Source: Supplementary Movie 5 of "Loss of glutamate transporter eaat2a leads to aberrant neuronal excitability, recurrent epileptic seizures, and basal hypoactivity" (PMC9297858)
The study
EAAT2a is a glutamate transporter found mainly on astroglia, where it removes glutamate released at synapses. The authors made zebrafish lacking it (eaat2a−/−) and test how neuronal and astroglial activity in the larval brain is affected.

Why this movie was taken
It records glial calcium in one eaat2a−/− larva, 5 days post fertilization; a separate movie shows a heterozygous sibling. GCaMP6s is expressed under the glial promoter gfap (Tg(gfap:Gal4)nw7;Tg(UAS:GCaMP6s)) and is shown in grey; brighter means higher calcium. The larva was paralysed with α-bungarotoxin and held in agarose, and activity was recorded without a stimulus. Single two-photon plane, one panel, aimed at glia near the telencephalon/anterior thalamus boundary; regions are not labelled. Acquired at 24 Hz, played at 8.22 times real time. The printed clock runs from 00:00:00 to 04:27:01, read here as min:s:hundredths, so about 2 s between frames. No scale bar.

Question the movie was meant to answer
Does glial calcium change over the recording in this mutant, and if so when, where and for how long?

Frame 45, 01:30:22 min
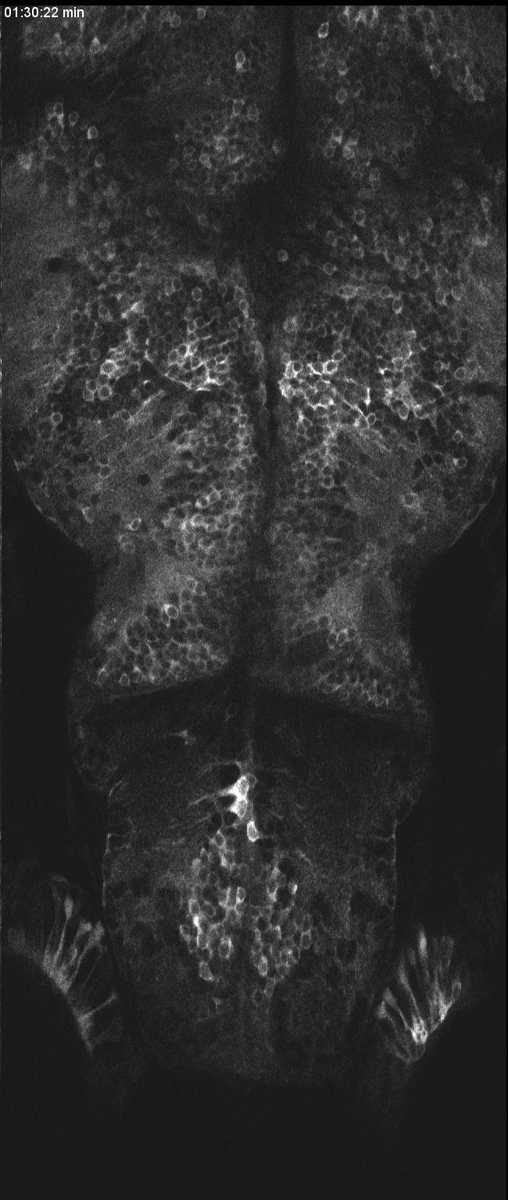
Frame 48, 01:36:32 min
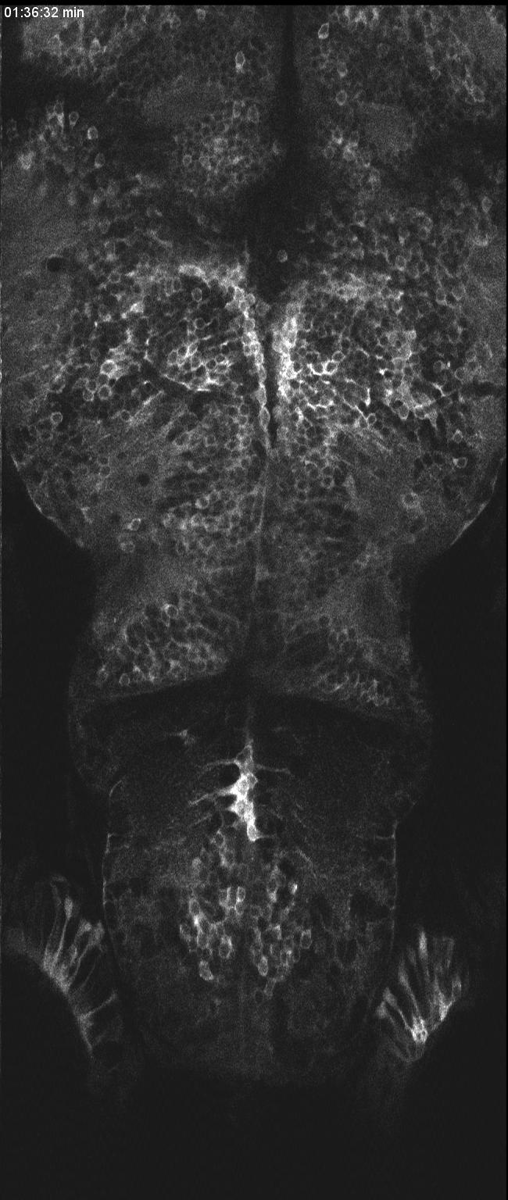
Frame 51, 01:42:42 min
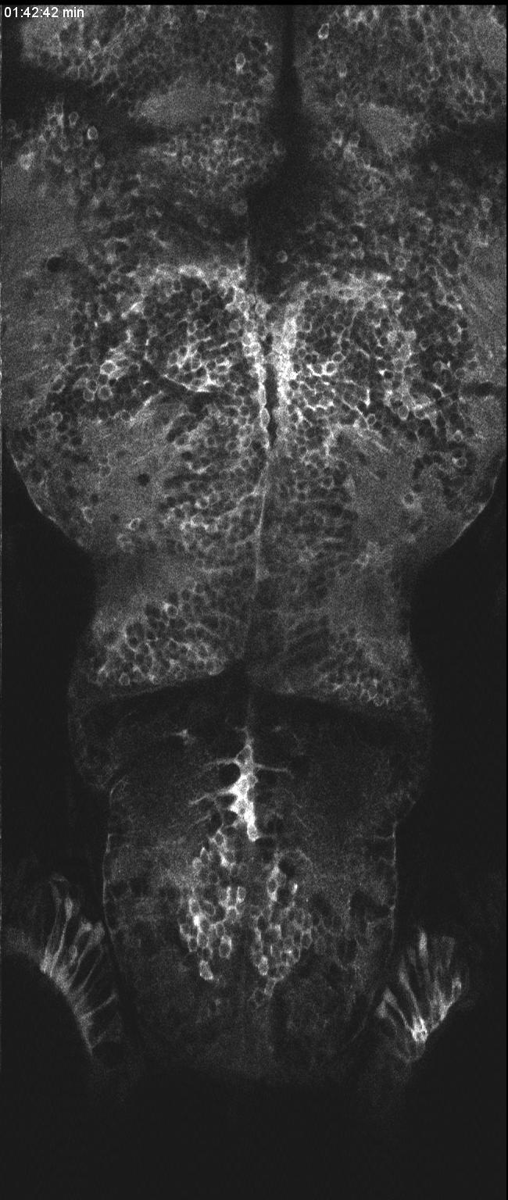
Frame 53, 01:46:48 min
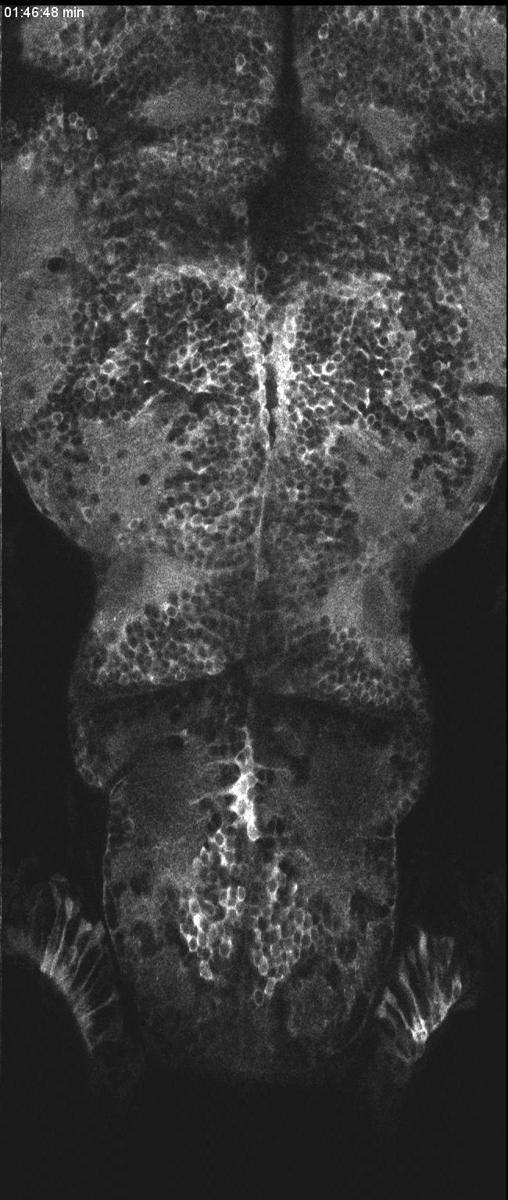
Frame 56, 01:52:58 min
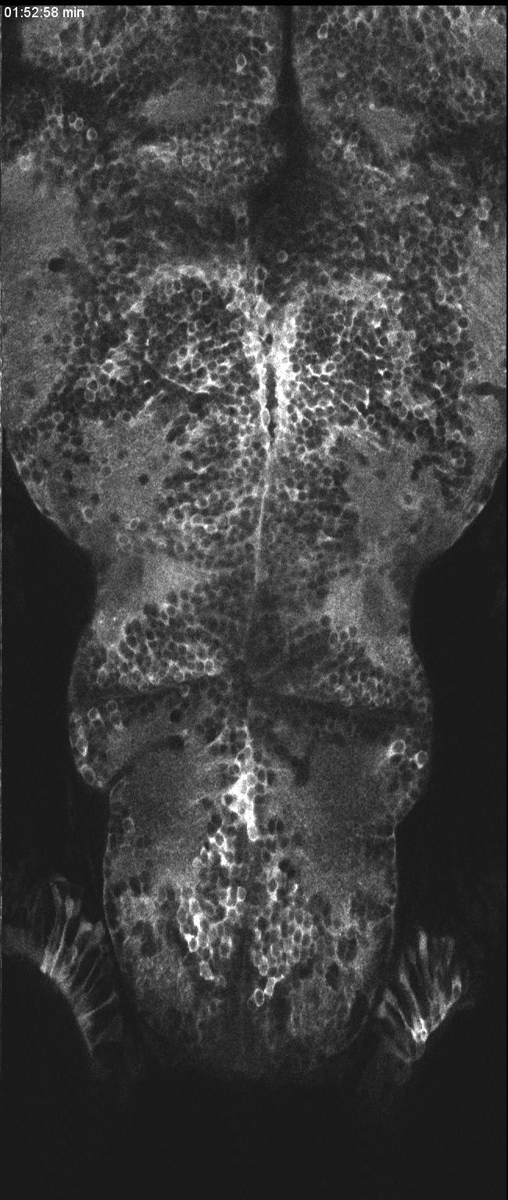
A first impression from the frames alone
Telencephalic midline astroglia rise about 20 s before the neuropil around them, the reverse of the midbrain order. Seen: the branched midline cells begin brightening at about 1:24 and are bright by 1:30, while the neuropil beside them stays near rest until about 1:46-1:52. In the midbrain, neuropil and ring-shaped cells rose first and glia followed. The simple account, local neuronal firing followed by a local glial response, therefore does not fit here. Inference: the glia could be driven by the medial ring cells in front of them, by distant input or a modulator such as noradrenaline, or by other glia. They could also help prepare the later neuropil rise. Activity above or below the plane, or in neurons without reporter, could have come first.

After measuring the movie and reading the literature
Forebrain glia rise between two neuropil steps
In one seizure in one fish, forebrain midline glia brightened about 18 seconds before the main rise of the tissue beside them, but most nearby ring-shaped cells, and more weakly that tissue, had already begun to rise, so the glia did not clearly go first.

Limits first: one seizure in one fish, no neuron-only label, no perturbation and no second glial seizure movie. Timing can be judged; cause cannot.

The first reader saw branched glia at the telencephalic midline brighten well before the tissue beside them and read a reversal of the midbrain order. The visible part is real. All 5 column units rise fastest at frames 43-46, and all 28 neuropil tiles reach half-maximum only at frames 54-57, a gap of about 18 s in the pooled traces. Drift, repeated frames and saturation do not explain it.

The reversal is not supported. All 28 tiles had a first, small rise above 5 SD by frame 41, fastest at frames 40-42. It is only 6-26% of the later peak and fades before the main rise, so ordinary display gain hides it. More strongly, 32 of 37 telencephalic ring cells, picked on late frames, reach 10% of peak by frame 40; the earliest column unit does so at frame 42. Ring cells and neuropil also come before glia in the midbrain (24 of 24 tiles at frame 39, 6 of 6 midline segments at 45-46).

Some measures go the other way. By half-maximum, 21 of 37 ring cells follow the column. By 10% of peak, only 11 of 28 tiles precede it. Faint 5-SD crossings overlap. These follow partly from a two-step curve. The weak far-neuropil step might include out-of-focus light: in-plane bleed from the bright column is small, but a dimmest-pixel test was not decisive. The ring-cell lead does not depend on it; that ring cells are neurons is inferred.

The second step follows new surges in midbrain and thalamus and starts in the same frame at every distance from the column, though it completes sooner nearby. Distant input is the simpler reading; glial gating is not excluded. The mutant neuronal movie shows a similar two-step telencephalic rise, with scatter a caveat. The heterozygous glial movie has no event.

The source paper reports late forebrain neurons and plots a stepped curve in Figure 4e without comparing glia and neuropil. Its Figure 5c shows another regional glial order from the one here. Nearest is PMC6707163: in drug-induced seizures neural activity precedes glia, then grows drastically when glia begin. What remains new is one example of the column's timing between two telencephalic steps; the claimed reversal is not.

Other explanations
1. First reader's: glia lead the local tissue, reversing the midbrain order (about 8%). For: 5 of 5 column units reach half before 28 of 28 tiles and before 21 of 37 ring cells. Against: 32 of 37 ring cells reach 10% before any column unit; 28 of 28 tiles have their early rise before 5 of 5 units. Its stated refutation (telencephalic neurons before 1:24) is met only if ring cells are neurons.

2. Glia follow step 1 and then help trigger or gate step 2 (about 12%; compatible with the ORDER above). For: sequence; step 2 finishes sooner near the column; precedent in PMC6707163. Against: same start frame at all distances; midbrain and thalamus surge first; near rings contain glial processes. Not testable here.

3. Far-neuropil step 1 is bleed-through or out-of-plane signal (about 20%). For: it dips with the ring cells at 44-48; the dimmest pixels share it, at a slightly larger fraction of their later rise than ordinary neuropil (0.16 versus 0.12 right, 0.17 versus 0.15 left). Against: while the column core gains 128 grey between frames 42 and 48, neuropil 25-60 px away falls 1.3-3.5 on both sides, so in-plane bleed from a bright structure is small at that range; tissue-free background is flat. Ring-cell lead does not depend on this.

4. Drift, splice, saturation or display artefact: under 2%.

5. A neuromodulator such as noradrenaline drives the glia: cannot tell.

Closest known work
PMC6707163 (Diaz Verdugo 2019; opened, passages), nearest: same gfap:Gal4/GCaMP6s line. In the first PTZ generalized seizure, thalamic neural activity precedes glia and 'grew drastically as soon as the glial activity was initiated'; telencephalic neurons are recruited more slowly. Same: neural, then glial, then large growth. Differs: drug model, thalamus, separate neuronal expression; there growth came as soon as glia began, here about 20 s after.

PMC9297858 (source; opened): delayed forebrain neurons and the stepped curve.

Left as new: the column's place between the two telencephalic steps, in one spontaneous genetic seizure (n = 1 event).

PMC6424556 (not opened; search result): whole-brain PTZ imaging; the source paper, citing Liu and Baraban 2019, says it found anterior-to-posterior spread. PMC4471369 (not opened; abstract): astroglial synchronization in in-vitro seizure-like events.

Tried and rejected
Repeated frames, drift, saturation, global brightness change: rejected. A glial wave that carries the neuropil outward: not supported by the step 2 start (frame 53 at all distances), though completion is graded. Dimmest-pixel test for bleed-through: not decisive. Bleed-through from the column: small, but bleed from ring cells and from other depths remains untested. Heterozygous movie as a replicate: no event. First column mask seemed to rise at frame 39 because it included ring cells; replaced in checks. Half-maximum as sole measure: misleading for two-step curves, and reported above because it favours the first reader.

